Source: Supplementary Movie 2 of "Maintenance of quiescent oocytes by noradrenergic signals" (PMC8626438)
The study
The authors ask whether octopamine (in worms and flies) and its vertebrate counterpart norepinephrine (in zebrafish) have a role in oocyte quiescence under unfavourable conditions, such as lack of sperm or food. They use mutants that cannot make these signals.

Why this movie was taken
It is one of three matched recordings of ovulation in living Caenorhabditis elegans: wild type (Movie 1), tbh-1 mutant (this one) and tdc-1 mutant (Movie 3). tbh-1 encodes tyramine β-hydroxylase; the mutant carries a deletion and makes no octopamine. By the methods, the worms were young adults with 0 or 1 embryo, anaesthetised for 30 min in 0.01% tetramisole; gonadal sheath contraction and ovulation were recorded for 60 min at 20 frames/s. Single greyscale panel, transmitted light (it looks like DIC), no fluorescent marker. Playback is stated as 10 times the recorded speed. No clock, scale bar or labels are printed; whether the file covers the full recording is not stated.

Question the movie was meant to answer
In a tbh-1 mutant with its own sperm, how does ovulation proceed, and does it differ from wild type?

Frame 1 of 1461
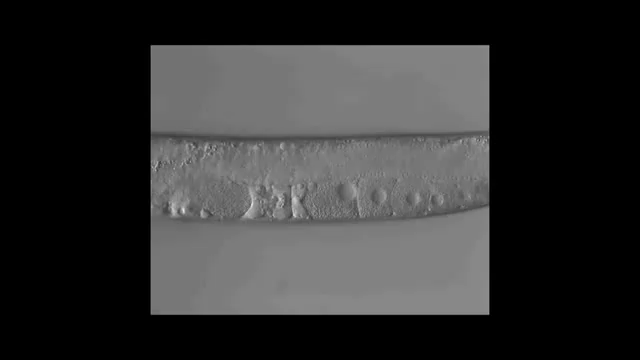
This is the proximal end of one gonad arm in a young tbh-1 hermaphrodite, an assembly line that delivers one oocyte at a time to stored sperm. Oocytes queue in single file, arrested in meiotic prophase, inside a thin sleeve of contractile sheath cells. Normally, major sperm protein released by sperm triggers maturation of the oocyte nearest the spermatheca: its nuclear envelope breaks down, its cortex rearranges and it rounds up. The sheath then contracts harder and faster, the distal spermathecal constriction dilates and is pulled over the oocyte, and fertilization follows inside before the egg exits to the uterus. The mutant makes no octopamine, so the movie asks whether this sequence still runs when sperm are present.

Ovulation has not begun. The most proximal (−1) oocyte still has a large, smooth, intact nucleus, so it has not yet matured. That nucleus lies against the distal side, away from the spermatheca, a position typical of an oocyte nearing maturation. Younger oocytes behind it have smaller, more central nuclei. The spermatheca is empty of any oocyte and folded; the small granular bodies within are probably sperm. The granular cell on its uterine side is probably an embryo from an earlier ovulation.

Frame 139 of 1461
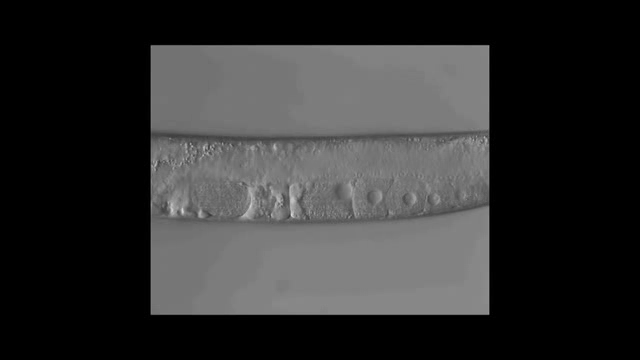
The −1 oocyte is still waiting in prophase. Its large nucleus stays round and against the distal side throughout, so nuclear envelope breakdown has not happened and ovulation has not started. By the end this nucleus looks softer while the −2 nucleus looks crisper, which fits a small focus change better than early breakdown.

The whole region slides a little toward the uterus from the middle of the interval. The intestine alongside the oocytes travels as far as the oocyte nuclei do, so slow body movement explains most of this, not progress toward ovulation. Superimposed on it are brief jerks of the oocytes alone: the −1/−2 border dents toward the spermatheca for only a few frames at a time, most clearly at the very end. The sheath probably causes these, as it twitches gently between ovulations in wild type. Once, early on, the clear tissue at the spermathecal entrance swells toward the oocyte and recovers within a few frames, so the neck seems to twitch as well. It does not dilate, and no oocyte enters.

On the uterine side, the granular cell now shows a smooth, rounded end, which strengthens the reading that it is an earlier embryo.

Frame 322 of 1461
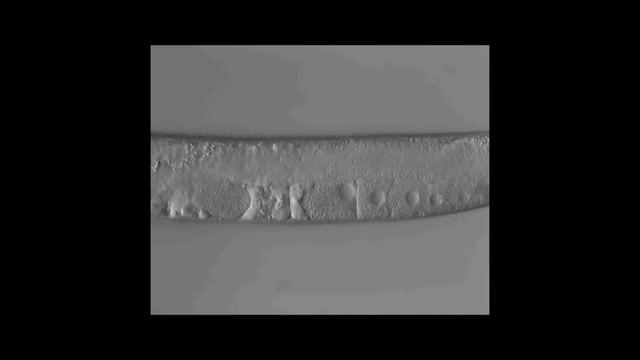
The −1 oocyte is still in prophase while the sheath keeps twitching around it. Its nucleus remains large and round against the distal side. The outline is softer by the end, but the nuclei of younger oocytes blur as well while cytoplasmic granules sharpen, so a focus change explains this better than nuclear envelope breakdown.

The file of oocytes slips back slightly. Early in the interval, the −1/−2 border and the nuclei behind it move a little away from the spermatheca while intestine and spermatheca stay put, so this is relaxation within the gonad rather than body movement. At least twice more, the border dents sharply toward the spermatheca and springs back within a few frames, carrying the −1 and −2 nuclei with it. Such short, reversible jerks are what weak basal sheath contractions should produce: they squeeze the file but do not advance it. Between them the border becomes straighter.

The spermathecal entrance stays narrow, apart from one brief swelling of its ventral lobe that also reverses. On the uterine side, the probable embryo now shows a fuller oval outline, without visible division.

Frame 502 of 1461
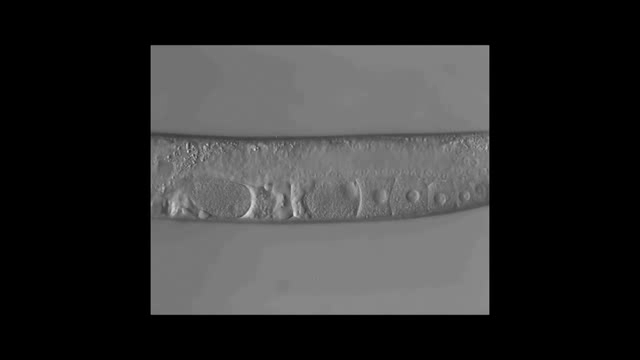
The −1 nucleus is losing its outline, the first hint that this oocyte is entering maturation. It fades gradually to a faint shadow near the distal border during the first half of the interval, while the −2 nucleus keeps its contrast over the same frames, so simple defocus is a weaker explanation than before. In wild type, nuclear envelope breakdown precedes rounding, so it may be under way, but without a nuclear marker this is not certain.

The oocyte is not yet lastingly rounded. Its leading edge gradually loses the pointed notch and draws into a smoother curve beneath the clear spermathecal tissue, which could be an early cortical rearrangement. The border with the −2 oocyte, however, stays straight for nearly the whole interval and bows into that neighbour only in the last few frames. The bow arrives abruptly, with the −2 nucleus and the −2/−3 border jolted away from the spermatheca together, so it looks like a sheath twitch squeezing the −1 oocyte rather than a settled change of cell shape.

The spermathecal entrance remains closed. Without octopamine, the oocyte appears able to start nuclear change.

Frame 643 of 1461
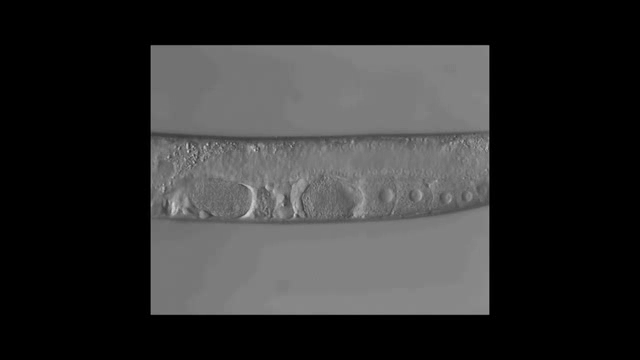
The sheath now contracts harder around the −1 oocyte, and the oocyte rounds up, so maturation is clearly under way although ovulation has not started. From early in the interval, the border with the −2 oocyte bows into that neighbour, flattens and bows again, roughly every 20 frames, with the swings largest around the second half. The younger nuclei jerk back and forth with it while the body wall and intestine stay nearly still, as expected if sheath contractions rhythmically squeeze the file.

A lasting shape change then emerges beneath this rhythm. Later in the interval the oocyte pulls away from its corners: its upper side domes, its distal end stays convex for longer, and clear space opens between it and the −2 oocyte along the ventral side. Cortical tension in the oocyte probably holds this rounded form, because it persists between squeezes.

Nuclear envelope breakdown is now the best reading. Only a diffuse oblique shadow remains where the −1 nucleus sat, while the −2 nucleus is crisp.

The −2 and younger oocytes shift slightly away from the spermatheca, probably displaced by the bulge. The spermathecal entrance stays closed, cupped around the leading edge. Maturation therefore proceeds without octopamine when sperm are present.

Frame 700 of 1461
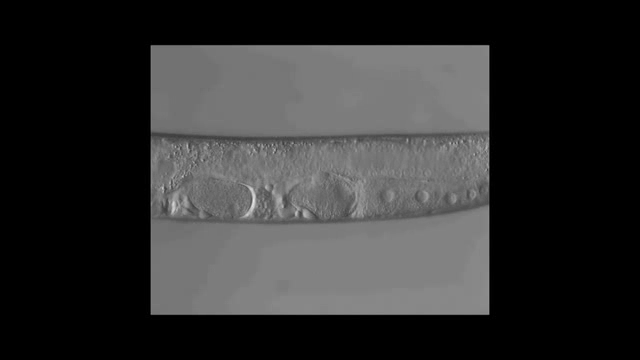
The −1 oocyte has begun to enter the spermatheca, so ovulation is starting. At first its leading edge stays blunt behind the clear crescent at the entrance. It then pushes steadily forward, thinning the middle of the crescent until the tip fills that space and clear tissue remains mainly along the ventral flank. The distal entrance is probably dilating; in wild type, LIN-3/EGF from the oocyte promotes this through IP3 signalling in the spermatheca. The tip has not visibly reached the granular inner chamber.

The oocyte's rear hardly advances, so the cell is elongating through a still narrow opening rather than moving as a whole. Stronger sheath contraction probably squeezes it and draws the spermathecal rim over it. The younger oocytes meanwhile shift away from the spermatheca, so a simple push from behind by the file is unlikely.

The shadow at the rear of the −1 oocyte fades without a nucleus reappearing, consistent with nuclear envelope breakdown, although focus changes late. Without octopamine, the mature oocyte can still start entry.

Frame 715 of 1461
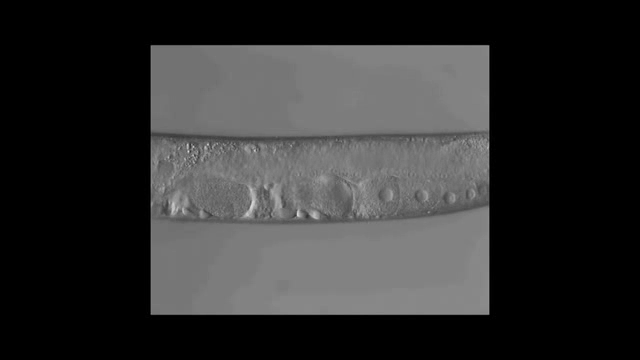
The −1 oocyte keeps edging into the spermathecal entrance, and the entrance has begun to slide over it. The tip broadens and presses on the clear wall in front, which thins and shifts a little toward the uterus. Along the ventral flank, the small clear bodies, probably cells of the spermathecal rim, move the opposite way, toward the −2 oocyte. A dilated rim drawn over its cargo would give this pairing; in wild type the contracting sheath pulls it.

The rear border also advances slightly toward the spermatheca, and the younger nuclei follow by a smaller amount, which fits another sheath contraction bearing on the file. The tip blurs as the focal plane shifts, so its exact position is uncertain. Clear tissue still separates it from the granular zone beyond, and fertilization is not yet expected.

The −2 nucleus and its border with −3 become crisp, yet no rounded nucleus reappears in the −1 oocyte, only diffuse shading near its rear. This further supports nuclear envelope breakdown. Fine oblique lines persist from the oocyte's dorsal shoulder toward the −2 cell, probably sheath stretched over its rounded rear.

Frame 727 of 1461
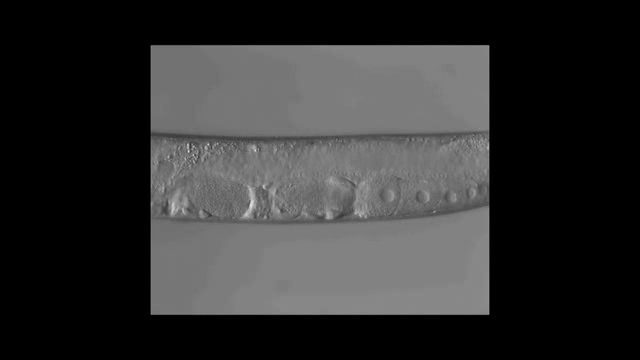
The −1 oocyte is now clearly entering the spermatheca. Its front swells from a blurred taper into a broad, coarsely granular lobe that presses against the thinning clear wall, while its rear border does not advance and even drifts slightly back. Meanwhile the clear bodies along its ventral flank, probably cells of the spermathecal rim, slide further and faster distally past it. The opposing motion suggests that the dilated entrance is being drawn over the oocyte as much as the oocyte is being pushed in; sheath contraction, known to pull this rim in wild type, is the likely force.

The coarse granules may be oocyte cytoplasm coming into focus or sperm around the front, so fertilization cannot be judged. The narrow granular zone beyond remains between oocyte and embryo, so it may belong to the spermathecal–uterine junction rather than the main sperm chamber, as I had assumed. Octopamine is evidently not required for entry to get this far.

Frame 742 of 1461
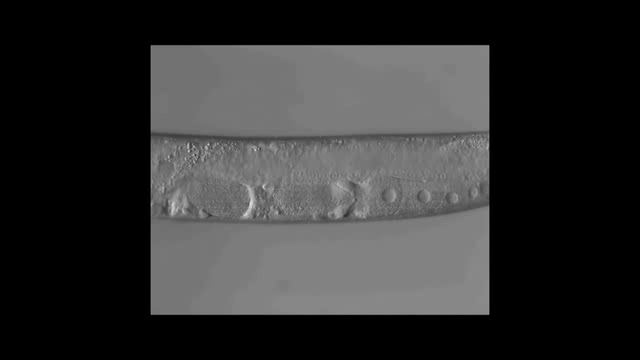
The −1 oocyte is passing almost wholly into the spermatheca, whose distal rim is being drawn over its trailing end. The coarsely granular front spreads until it fills the chamber nearly to its clear wall, but gains little ground. At the rear, the broad rounded border narrows progressively to a blunt cone. Clear tissue on its dorsal and ventral flanks converges toward the −2 oocyte, the ventral bodies sliding further distally, which strengthens their reading as rim cells.

The younger nuclei do not follow the oocyte inward and even drift slightly away, so the file is not pushing it. Sheath contraction probably pulls the rim distally, while constriction of the rim squeezes the rear into a taper. The sharp oblique edge on the dorsal shoulder, which I earlier took for stretched sheath, now looks more like a rim fold.

The cone still touches the −2 oocyte, so closure is not complete. Fertilization could now occur but cannot be seen. Engulfment evidently does not require octopamine.

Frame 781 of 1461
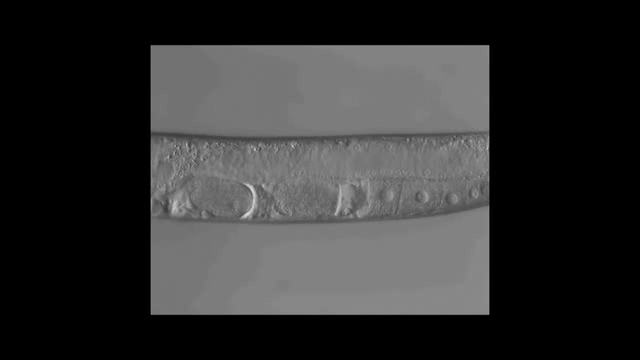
The distal spermatheca closes behind the oocyte, completing its entry. The trailing cone shrinks quickly and loses contact with the next oocyte as clear rim tissue from the dorsal and ventral flanks merges into one continuous band. That band then slowly straightens into a thick plug, probably the contracted distal neck cells. The front hardly advances while the rear withdraws, so the egg cell compacts into a blunt oval held between this neck and the still-granular junction toward the uterus. Actomyosin contraction of the spermathecal wall and the cell's own cortical tension could both shape it.

In wild type, fertilization happens about now, but neither sperm entry nor a pronucleus is visible here.

The former −2 oocyte becomes the new −1. Its bowed distal border straightens, suggesting relief from the tension of engulfment. Its nucleus softens but remains rounded and in place, so a focus shift is likelier than breakdown. Ovulation into the spermatheca therefore completes without octopamine; exit to the uterus remains to be seen.

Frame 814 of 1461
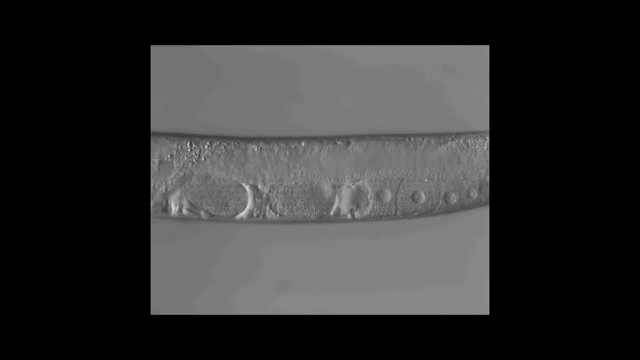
The spermatheca now holds the egg between two closed ends, and its wall appears to be moulding the cell. The egg's blunt distal end gradually loses its dorsal corner, and a clear wedge, probably contracting wall or neck tissue, fills the space. The opposite end also grows rounder, with clear tissue showing above and below it. Actomyosin tension in the wall, together with the egg's own cortex, would produce this rounding, although a focal shift sharpens the granules and some edges.

The distal neck swells from a straight band into a rounded plug that indents the new −1 oocyte, as expected if its cells shorten and thicken while closing the door. The new −1 nucleus stays round and intact, so that oocyte has not matured.

The junction toward the uterus stays narrow, and the egg's slight advance matches a shift of the embryo and oocytes alike, so exit has not begun. In wild type the egg also pauses here, while fertilization and early eggshell assembly proceed; neither is resolved here.

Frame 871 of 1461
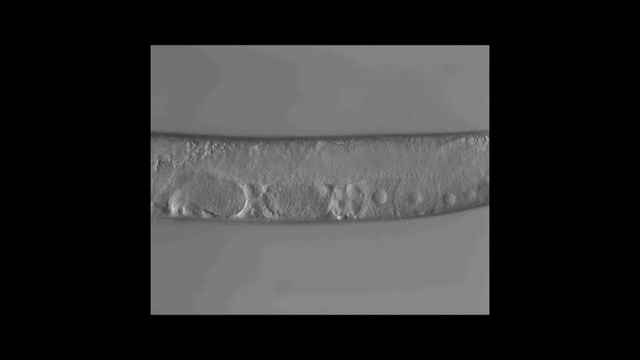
The spermatheca still holds the egg while its closed distal neck reorganises. The smooth plug breaks up progressively into several rounded clear lobes. Most of this happens while neighbouring nuclei and the embryo stay in steady focus, so it is probably a real change in the tissue. The lobes are most likely neck cells folding and bulging as they settle into the closed state. Sperm swept into the neck could contribute but cannot be identified, and a late focal shift sharpens the lobes further.

The wall keeps the egg a compact oval. Its length barely changes, and its distal end narrows into the closed neck. Toward the uterus, rounded clear cells come into view between egg and embryo, mainly with that focal shift. This junction stays pinched, so exit has not begun; the late small displacement is shared by the embryo and oocytes, as expected for body movement.

The new −1 oocyte keeps a round, intact nucleus and still bears the plug's indentation, so it remains in prophase. Closure and retention of the egg therefore hold without octopamine.

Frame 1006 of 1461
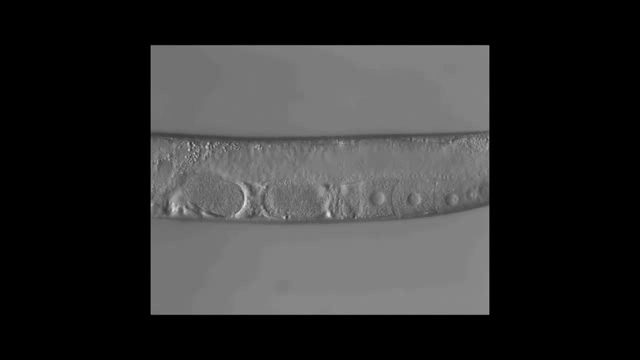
The spermatheca still holds the egg, and its closed distal neck appears to be settling from a bulging plug into a compact, folded valve. The clear lobes gradually lose their rounded outlines and become narrow, roughly parallel folds, while the new −1 oocyte's indented border straightens beside them. Loss of the bulge would relieve pressure on that oocyte, probably as neck cells flatten and pack together. Focus drift sharpens the younger nuclei and the embryo's edge early, so it may exaggerate the change, but the folding continues afterwards.

The egg's distal end becomes blunter while its length and position barely change, as expected if it stays confined by wall tension and both ends remain shut. The junction toward the uterus has not opened, so exit has not begun.

The −1 nucleus remains round, large and intact, so no second maturation has started. Without octopamine, the spermatheca still keeps the egg separated from the waiting oocytes; fertilization remains unresolved.

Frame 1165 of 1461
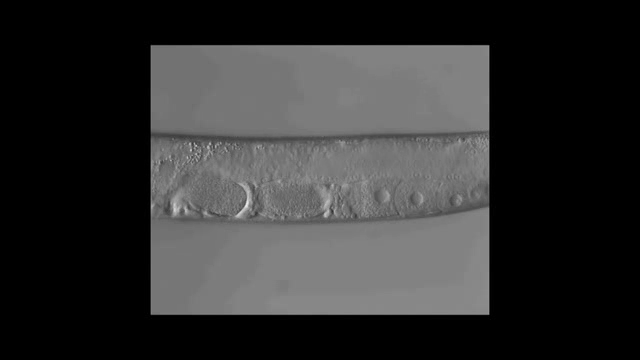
The spermatheca appears to be starting to push the egg toward the uterus. For most of the interval the egg holds its position and its uterine end gains a smooth double outline, possibly the stretched wall or an early eggshell. That end then extends late on, thinning the clear tissue of the spermathecal–uterine junction to a narrow strip against the embryo. The embryo and oocyte nuclei drift slightly the other way, so body movement cannot explain the advance. Focus changes could still exaggerate it.

The egg's distal end barely follows, so the cell elongates instead of sliding out whole. This fits actomyosin squeezing in the spermathecal wall against a closed distal neck, with the junction beginning to yield. In wild type, calcium signalling drives this contraction (PMC3650001).

Small refractile bodies travel the opposite way. They pass slowly along the egg's ventral side toward the distal neck while the egg stays put, and a similar mark moves along its dorsal side. They are probably sperm squeezed between egg and wall, although moving folds of the wall could look alike.

The neck's folds look more lobed again, but it stays shut, and the new −1 oocyte keeps a round, intact nucleus. Lack of octopamine evidently does not prevent this preparation for exit.

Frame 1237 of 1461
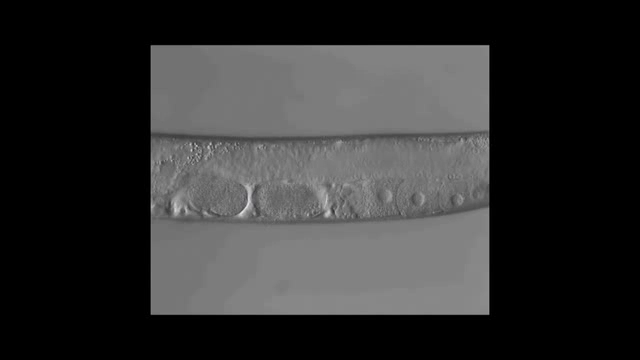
The spermatheca keeps pressing the egg against the spermathecal–uterine junction, and the junction may be starting to open around it. The egg's granular cytoplasm shifts toward the uterus more than its distal end does and gradually fills the space inside the smooth double outline. The clear junctional tissue narrows from a thick crescent to an hourglass-shaped strip between two convex surfaces, egg and embryo. The embryo's edge moves slightly toward the egg, so part of the narrowing may come from embryo repositioning or a focus shift.

Marks on the egg's dorsal and ventral flanks keep sliding distally, new ones starting from the junction itself. They could be sperm moving back along the egg, or the lips of the valve being drawn over it, much as the distal rim was drawn over the oocyte at entry.

The egg's distal end barely moves, while clear tissue broadens over its distal dorsal shoulder. This fits actomyosin contraction of the wall and neck behind the egg, pressing cytoplasm forward. The filling of the double outline suggests it was more likely stretched wall or the cell's own edge than a rigid eggshell.

The distal neck stays shut. The new −1 nucleus softens and shifts slightly away from the spermatheca but remains visible, so a second maturation is not established. Exit is not complete.

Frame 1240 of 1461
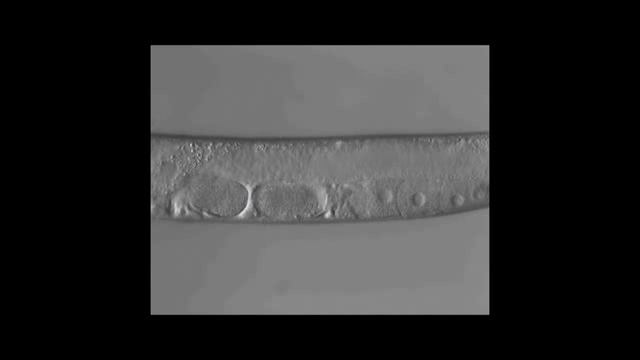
The spermatheca still holds the egg against the junction toward the uterus, and nothing in this very short interval shows it moving out. Granules in the egg, embryo and intestine, along with the lobes of the distal neck, all soften together while the egg and embryo stay in place, so a focal shift explains nearly all of the change.

The new plane shows the egg's distal end as a rounded surface capped by a clear crescent, probably spermathecal wall or neck tissue. The broad clear patch over its dorsal shoulder, which I read as tissue contracting behind the egg, therefore depends partly on focus and is weaker evidence for squeezing than I suggested.

The junctional tissue remains a narrow hourglass between egg and embryo; its marginal thinning is too small to count as opening. The new −1 oocyte's nucleus is faint but still visible, so a second maturation remains unsupported.

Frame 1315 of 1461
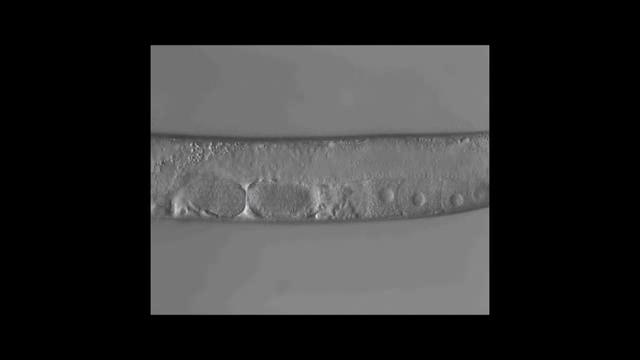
The spermatheca is now shifting the whole egg toward the uterus, although a thin partition still separates it from the embryo. Both ends of the egg move gradually in that direction with little change in length, unlike the earlier advance, in which the front extended while the rear held. The waiting oocyte nuclei barely move, so whole-body movement is an unlikely cause. The embryo's facing edge is displaced and flattens against the egg, and the junctional tissue between them thins from an hourglass to a narrow strip, as expected under mutual pressure.

While the egg advances, marks along its dorsal and ventral flanks go on sliding distally from the junction. The widening junction is probably being drawn back over the egg as the wall shortens, so part of the egg may already lie on the uterine side.

The wall behind the egg follows it, and the folded neck spreads over the widening gap to the −1 oocyte. Contraction of the distal spermatheca probably drives this, with the closed neck preventing backflow. The small bodies that had travelled along the ventral side now arrive beside the egg's rear; this favours retained sperm, though wall folds remain possible.

The −1 nucleus is again round and clear, so its earlier softening was focal and no second maturation has begun. Without octopamine, exit is advancing but incomplete.

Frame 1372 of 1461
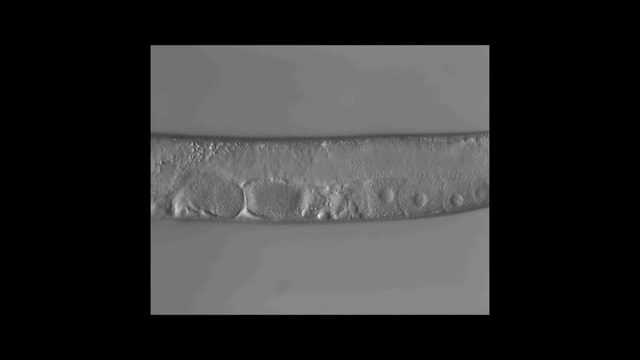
The spermatheca continues to expel the egg, and its distal chamber is emptying behind it. The egg's rear withdraws steadily toward the uterus while its front advances less, so the cell shortens and the gap to the new −1 oocyte widens. The waiting nuclei hardly move, which again argues against body movement. Contraction of the distal spermathecal wall probably drives this, with resistance from the embryo compressing the egg, although the egg's softening rear margin makes its exact edge uncertain.

A bright edge on the dorsal flank slides distally along the egg, away from the junction where it first appeared. If it is the lip of the spermathecal–uterine valve, the opening has already passed over a large part of the egg, and the thin partition ahead, which now bows toward the embryo, is mostly the contact between egg and embryo. This identification is tentative.

Small refractile granules gather between the egg's rear and the folded neck, where the ventral bodies were heading. They are probably sperm left in, or returning to, the vacated lumen; in wild type, sperm swept out with the egg crawl back (PMC7340503). Folded wall is an alternative.

The −1 nucleus stays round, and no second maturation has begun. Lack of octopamine has not blocked this stage of expulsion.

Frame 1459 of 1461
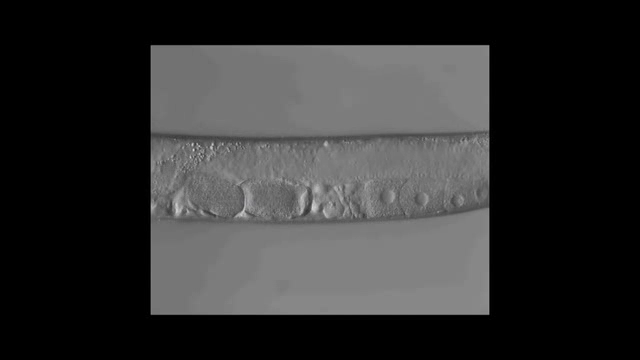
The egg finishes most of its advance and then comes nearly to rest, while a separate compartment takes shape behind it. Its cytoplasm keeps moving toward the uterus for about the first half of the interval and almost stops afterwards; the embryo in front scarcely moves. The bright dorsal edge goes on sliding distally until it slopes down close to the egg's rear. If this edge is the lip of the spermathecal–uterine valve, most of the egg now lies on the uterine side and the valve is closing behind it, but that identification is tentative.

Behind the egg, a ragged clear ridge becomes a smooth, dark-edged crescent. This may be wall or valve tissue closing; alternatively, it is the egg's own envelope, with clear space between it and the cytoplasm. If so, the earlier shortening was partly a misplacement of the rear margin. The refractile granules give way to rounded clear lobes as focus changes, probably cells of the collapsed wall, so sperm can no longer be followed there.

The clear wedges between egg and embryo shrink and the partition becomes a fine line, so the two lie almost directly apposed. Full release into the uterus is likely but not proven.

The new −1 nucleus remains round, so no second maturation has begun. With sperm present, this octopamine-less worm matured and ovulated an oocyte and largely expelled it; quiescence without sperm is untested here.

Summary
One gonad arm works as an assembly line. Oocytes wait in prophase, sperm signals normally trigger the most proximal to mature, sheath and spermatheca cooperate to engulf it, and the spermatheca then passes the egg to the uterus. Without a clock, times are frame numbers.

The −1 oocyte waited with brief sheath twitches (1–322). Its nucleus faded between about 310 and 430. The twitches strengthened from about 500, repeatedly bowing the −1/−2 border until lasting rounding was clear by 643. Entry began near 690–700. From 700 to 742 the spermathecal rim was drawn over the oocyte, and the neck closed behind it by 781. The file of oocytes then became almost still from about 900. The spermatheca held the egg while its neck changed from a plug into folds (781–1006). The egg pressed against the uterine junction from about 1165 and moved as a whole from about 1240, nearly stopping after about 1411. Meanwhile marks on its flanks slid distally. At 1459 it lay against the earlier embryo with collapsed, spermatheca-like tissue behind it. It has probably exited or nearly so, but release was not seen. The new −1 oocyte stayed in prophase.

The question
The movie shows that a tbh-1 worm, presumably using its own sperm, can complete one ovulation: stronger sheath contraction from about 500, maturation by 643, entry from about 700, closure by 781 and expulsion from about 1240. The oocyte stayed in one piece, so octopamine is not strictly required for these steps.

The wild-type movie shows the same order. Twitches grow before entry and subside afterwards, entry comes near 600–650, the egg is held, its rear moves off from about 1270, and marks slide distally along it at exit. It too ends with the egg against an embryo and clear, rounded tissue behind. The tdc-1 movie is alike, with entry near 540–600 and exit from about 1260. If the three files play at the same rate, the egg was held for roughly 500 frames here, 570–620 in wild type and 650 in tdc-1. One worm each cannot reveal a small difference in timing or contraction rate, but none shows a failed step. This agrees with the authors' statement that mutant ovulation is normal. Fertilization was not resolved, and quiescence without sperm or food is not tested.

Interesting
First, the oocyte was engulfed rather than simply pushed: rim tissue slid distally over it at 700–742 while younger oocytes did not follow the front inward. The sheath may thus pull the spermatheca over its cargo. I am fairly confident of the motion, less of the force. Imaging labelled sheath and spermathecal actin, with laser cuts at their junction, would test it.

Second, exit may mirror entry. Small marks ran distally along both flanks of the egg (from about 880 ventrally, from about 1060 dorsally), later ones starting at the uterine junction, in all three movies at exit. They could be the valve's lips drawn back over the egg, or sperm moving back, as known in wild type (PMC7340503). Confidence in the motion is high, in its identity low. Labelled sperm with a valve membrane marker would separate the two.

Third, a smooth crescent outlined the egg's rear at 1459. A clear compartment also forms behind the wild-type egg, which favours collapsing wall or valve tissue, but an egg envelope is not excluded. An eggshell reporter such as CBD-1, combined with labelled spermathecal membranes, would distinguish these and define the moment of exit.

